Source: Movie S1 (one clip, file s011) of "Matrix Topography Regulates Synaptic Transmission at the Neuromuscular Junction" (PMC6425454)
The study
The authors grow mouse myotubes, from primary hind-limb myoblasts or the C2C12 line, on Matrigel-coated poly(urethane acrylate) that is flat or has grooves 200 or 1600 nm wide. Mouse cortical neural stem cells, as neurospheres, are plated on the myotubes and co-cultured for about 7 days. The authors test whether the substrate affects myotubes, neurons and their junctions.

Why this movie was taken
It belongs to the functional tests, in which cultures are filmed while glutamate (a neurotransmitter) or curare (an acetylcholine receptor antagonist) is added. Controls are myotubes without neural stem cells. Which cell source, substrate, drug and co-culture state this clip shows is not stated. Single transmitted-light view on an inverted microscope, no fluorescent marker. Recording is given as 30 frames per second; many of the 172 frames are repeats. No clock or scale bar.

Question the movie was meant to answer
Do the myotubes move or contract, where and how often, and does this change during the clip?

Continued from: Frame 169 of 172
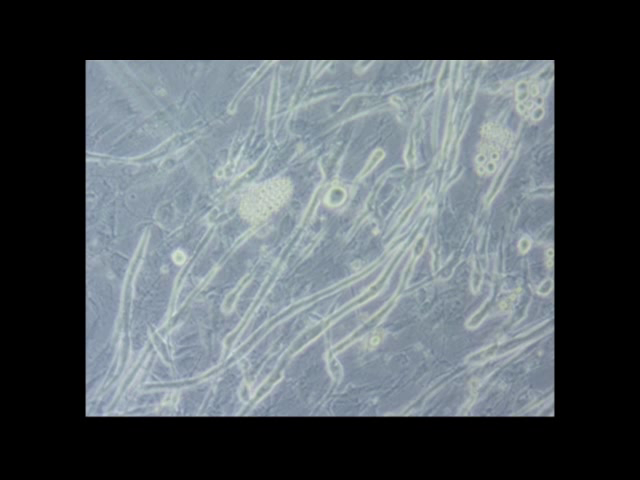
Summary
Myotubes shorten when depolarization releases calcium from the sarcoplasmic reticulum and myosin pulls on actin. They lengthen again as calcium is removed and elastic attachments pull them back. This partly aligned sheet was active from the start. The convergent bundle gave three small twitches, at about 0.2, 0.8 and 1.2 s, each lasting about 0.2 s, with tubes beside the large round cell pulling the opposite way. The right-hand club-shaped tube twitched on its own between about 0.4 and 0.8 s, while the bundle rested.

Near 1.6 s (frame 48), tubes across the field contracted together within 0.2 s. Three club-shaped tips retracted along their shafts, by up to a quarter of the large round cell's diameter, the bundle's meeting point was dragged toward the top of the field, and the left-edge tubes moved slightly. Relaxation began within about 0.2 s and slowed over seconds. The tip beside the round cell was half recovered after about 0.5 s and back by about 5 s. The left and right tips recovered roughly two thirds, and the bundle kept a displaced position. No further twitch was seen in the remaining 4 s.

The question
Mostly answered for movement, not for its cause. The myotubes contract: in the bundle and by the round cell (frames 6, 24 and 36), in the right-hand tube (frames 12 to 23), and almost everywhere at frame 48. The early rate is roughly two bundle twitches per second, a minimum because the picture is renewed only about every 0.2 s. Activity changes clearly, from frequent small local twitches to one strong shared contraction and then silence. At the moment of the contraction the whole field, bare areas included, brightened unevenly, and drifting particles then slowed. The bath was probably disturbed, perhaps by an added solution or a knock, but the clip shows no drug and gives no co-culture state. It therefore cannot say whether glutamate, curare, neurons or the muscle itself set the pattern.

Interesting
1. Small twitches stopped after the shared contraction. Strong depolarization may have inactivated sodium channels or acetylcholine receptors, or a drug or lost input may have silenced the tubes. I am confident of the change, but not of its cause. Membrane-potential recording with a marked time of drug addition, and vehicle addition as control, would test this.

2. Tubes that had fired out of step contracted together at frame 48. A shared chemical or mechanical stimulus, nerve input or electrical coupling could do this; near-synchronous firing in rat myotubes without neurons has been attributed to electrical connection (PMC5095645). I am confident of the near-synchrony within 0.2 s, but not of its source. Fast calcium imaging, with curare, tetrodotoxin or gap-junction blockers applied separately, could separate these.

3. Relaxation took seconds and differed between tubes, while the bundle never returned to its first position. Slow calcium clearance in an immature sarcoplasmic reticulum, weak recoil of free tips, or slipped attachments could each contribute. I am sure of the slow, uneven return, but unsure of its cause. Calcium imaging with length tracking, with and without partial SERCA inhibition, and marker beads in the Matrigel would help.

